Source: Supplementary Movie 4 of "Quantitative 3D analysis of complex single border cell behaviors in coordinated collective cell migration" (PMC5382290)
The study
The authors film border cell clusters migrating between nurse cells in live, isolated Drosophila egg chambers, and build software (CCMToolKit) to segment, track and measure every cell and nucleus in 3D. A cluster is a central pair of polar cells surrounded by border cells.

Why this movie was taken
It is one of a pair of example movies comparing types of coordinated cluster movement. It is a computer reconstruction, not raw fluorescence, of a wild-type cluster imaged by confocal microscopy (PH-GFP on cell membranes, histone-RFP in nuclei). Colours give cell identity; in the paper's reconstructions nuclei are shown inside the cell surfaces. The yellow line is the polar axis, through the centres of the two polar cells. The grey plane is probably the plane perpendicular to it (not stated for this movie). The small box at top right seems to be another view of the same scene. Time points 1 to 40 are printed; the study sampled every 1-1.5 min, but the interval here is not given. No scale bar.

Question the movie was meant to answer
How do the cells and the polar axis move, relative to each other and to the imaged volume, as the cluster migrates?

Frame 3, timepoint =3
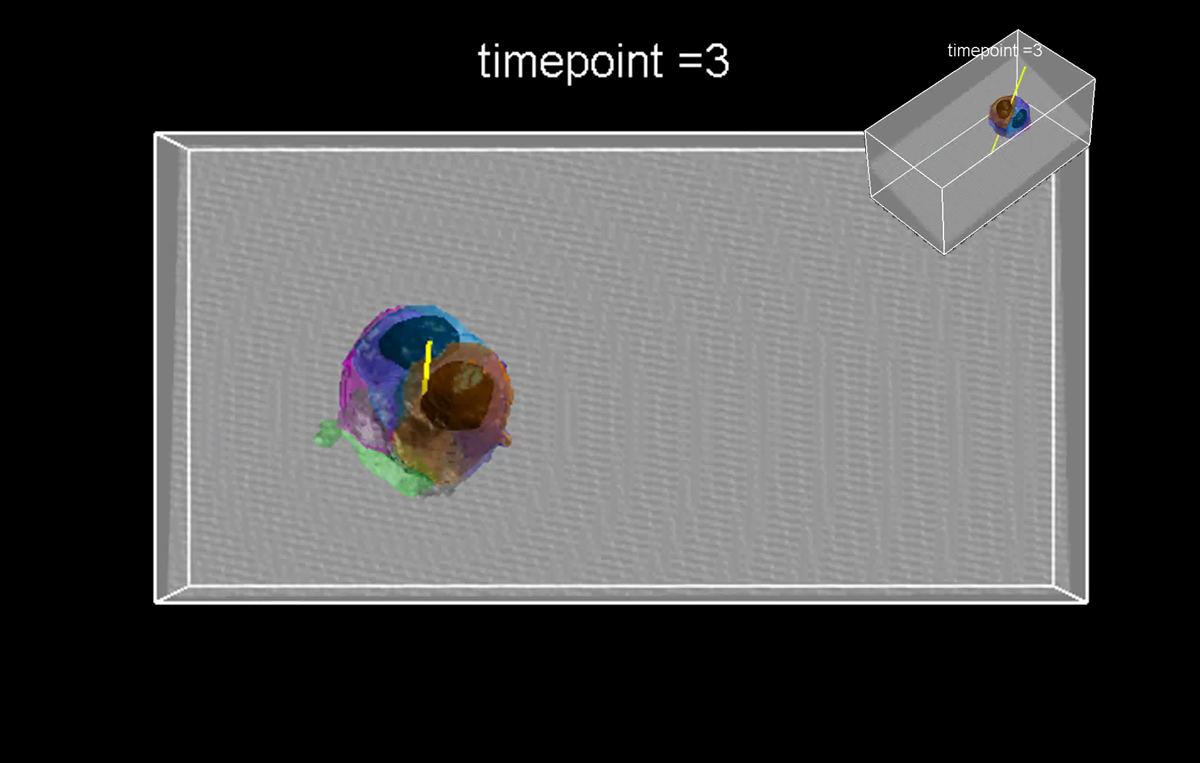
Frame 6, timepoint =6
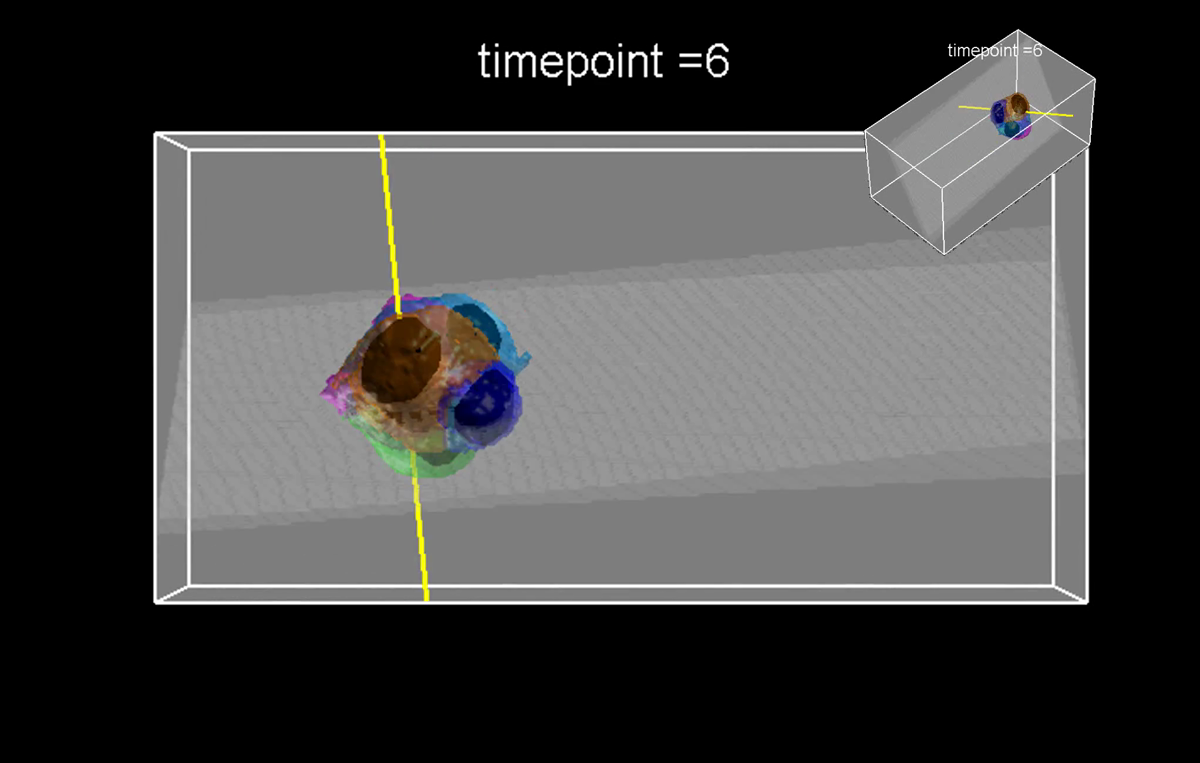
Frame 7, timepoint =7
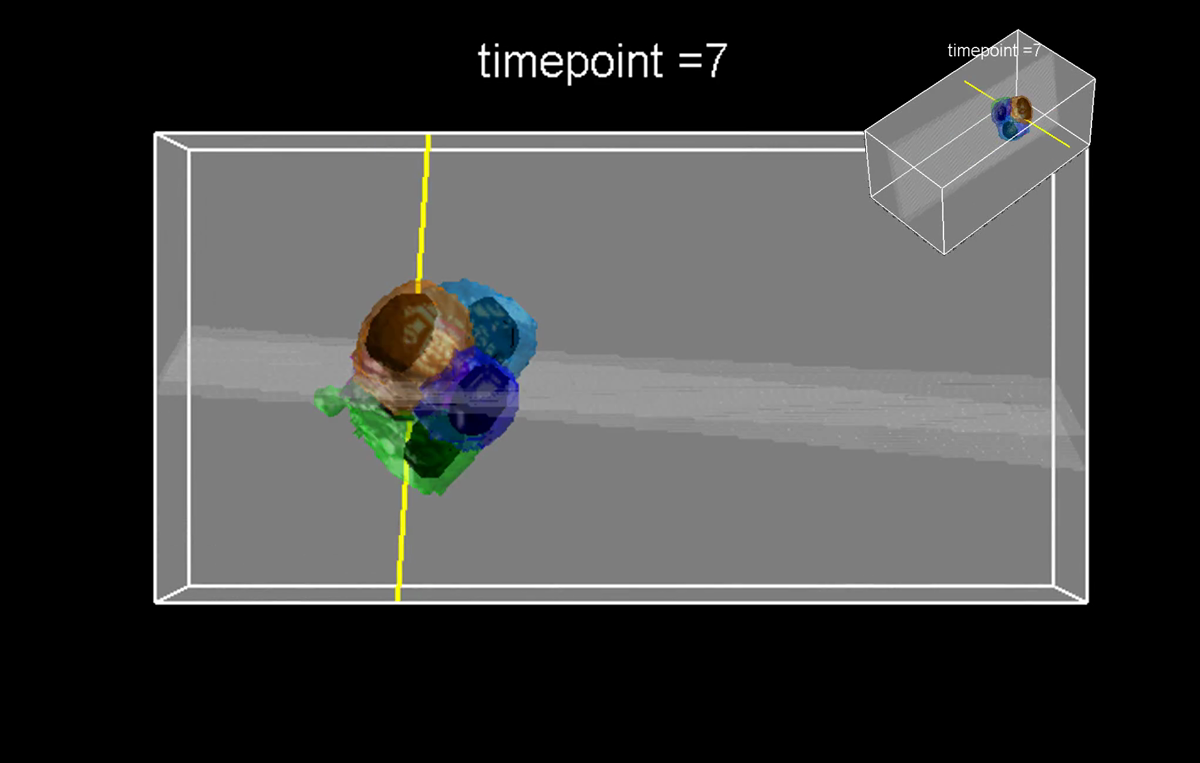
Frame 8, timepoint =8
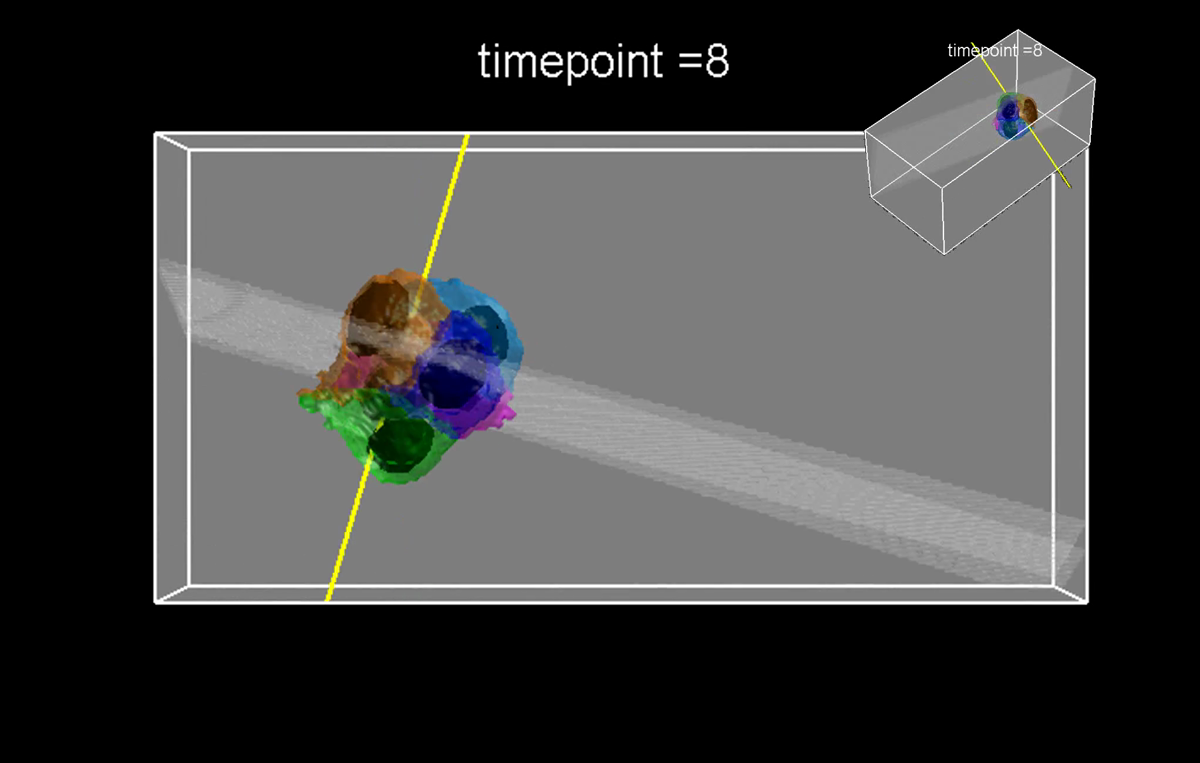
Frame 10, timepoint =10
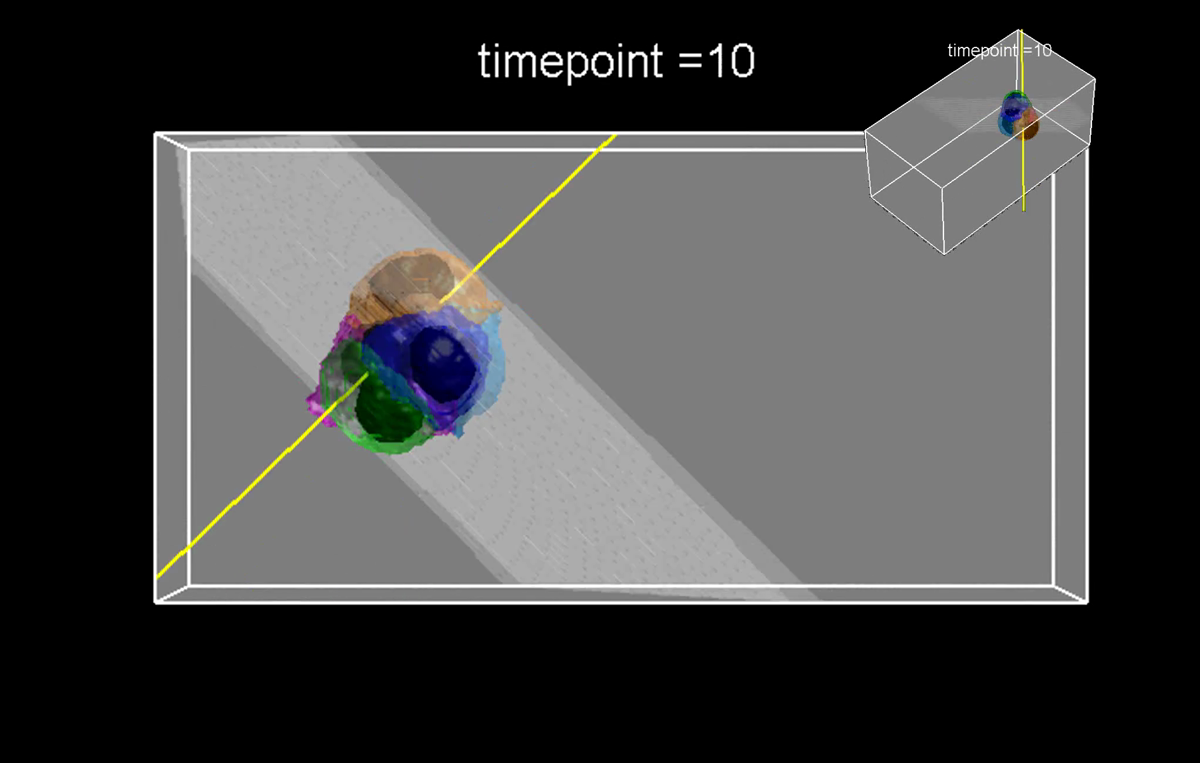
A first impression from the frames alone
The roll keeps one direction for nearly two turns, through a tumble, changes of leader and the start of travel. Cells on the viewer's side repeatedly climb, pass over the top, sink behind and return from below. The cell that is lowest at 7-8 is on top by 14-16, hidden at 18-21, underneath at 22-24, facing us at 25-28, on top at 29-36 and behind by 38-40. The front cell of 19 follows the same order in the second half: top at 24-33, far side at 34-35, bottom at 36-38. No sustained reversal is visible even after the tumble at 22-23. Random tugging by alternating leaders should sometimes reverse the roll, so the group may have a memory of its turning direction, through planar alignment of protrusions, front-rear signalling between neighbours, or a persistent asymmetry in the tissue track. The notes describe individual rolls but not this persistence.

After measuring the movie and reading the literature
One migrating cell ball rolled one way
In one reconstructed fly border cell cluster, the ball of cells kept mostly the same sense of roll about its travel route for over an hour, making about 0.8 to 1.5 turns while its rotation axis swung round, which ordinary slow-changing rotation could produce by chance.

One rotating cluster was measured (1 of 1), and it kept mostly one sense of roll. Whether that exceeds ordinary persistence was tested and is not established; whether it repeats could not be tested.

Seen. The inset is a second view of the scene, so depth can be recovered. Hand-placed nuclei give -340 deg of roll about the travel route, with 35 of 39 steps in one sense (31-35 across fits and jitter). The polar axis, found automatically, turns -486 deg by frame 29, with 23 of 28 steps in that sense. The running cluster, measured the same way, swings 47 to 115 and back to 52 deg, so the method can show a reversal.

Against the claim. The cluster makes about 0.8-1.5 turns, not nearly two. The axis steps back five times, by up to 27 deg where it is poorly conditioned, and nearly stalls at 20-24. Over all 39 steps only 29 axis rotations are negative. Magenta retreats about 100 deg. The rotation axis wanders, its correlation falls from 0.62 to -0.29 by lag 30, and roll fades to a turn about the vertical at 36-40.

The key test. Random independent steps cannot make this net rotation. Correlated steps can: at the observed lag-1 correlation, the net length has p = 0.07, the 35 of 39 count p = 0.009, and the lower count of 31 p = 0.07. With slightly stronger correlation, likely because measurement noise weakens the observed one, these become 0.24, 0.035 and 0.15. The authors also chose this movie to show rotation. So the first reader's memory is not supported, though not excluded: 12%.

My reading, 70%, is one bout of the known rotating mode with moderate persistence. The cause is untested. The paper finds internal extensions within 30 deg of the rotation vector and scaling with its speed, which would suit aligned tangential crawling, but at the same time points only. No nurse cells are drawn, so a track bias is also untested.

The paper reports the mode, a 0-1 angular momentum and axis turning size, and defines a rotation vector. In the figures and passages listed I found no signed roll over time, turn count or persistence. A border cell model obtains rotation from forces plus noise and reports about 90 deg in 3 h in vivo. Persistent rotation in confined epithelia is modelled already. What is left as new is a turn count and axis drift for one cluster: a new case of a known kind.

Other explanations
1. Memory of turning sense beyond ordinary persistence. About 12%. For: p = 0.009-0.013 for X sign and X net at matched correlation. Against: net length p = 0.07; p rises with slightly stronger correlation; axis opposed at lag 30; roll fades; movie selected.
2. Fixed asymmetry of the tissue track. About 12%. For: the X part keeps its sign while other parts change. Against: nothing direct; no nurse cells drawn and no second cluster.
3. Identity swaps or hidden-side errors. About 3%. For: green unmeasured at 17-25; frames 9-11 poorly conditioned. Against: polar axis, blind to border cell labels, gives the same sense.
4. Rotation of the whole egg chamber. About 2%. For: no nurse-cell reference. Against: a turn of the whole chamber would probably carry the off-centre cluster out of the box (inference); not measured.
5. Handed cell drive. About 1%; no mirror case or orientation, untested.

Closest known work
Nearest: PMC5382290 (opened, source). Same cluster, called rotating, and it has the signed rotation vector as a method. Left as new: turn count, sense kept over about 75 min, axis drift, in one cluster.
PMC4395426 (opened passages): border cell model and imaging; clusters rotate or rock, forces with noise suffice; about 90 deg in 3 h in vivo, along the travel axis. Differs: no sense or persistence test in the passages read.
PMC8129793 (opened passages): tumbling as percent of frames, raised in nonstop mutants; no direction in the passages read.
PMC4686989 (opened passages): confined-epithelium model; velocity-polarity feedback gives persistent rotation of either sense. Not border cells.
PMC13128136 (opened by word search): border cell model, no hit for rotat, tumbl or spin.
PMC9943890 and PMC12424739: abstracts only; rotating colonies and egg-chamber epithelium.

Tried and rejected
Single-view reading rejected as ambiguous in depth; the inset was calibrated instead. The independent-step null was too weak; replaced by a correlated null, which lowered my probability. Axis frames 9-11, 30-35 and 36-40 not used for claims. Azimuths near the X pole (light blue 8-12, 25-32; orange 14-21; magenta 15-16) not used to count turns. First control run crashed on a missing line, redone. Searches for Myosin II border cell work and rotating mammary acini did not return the papers sought.

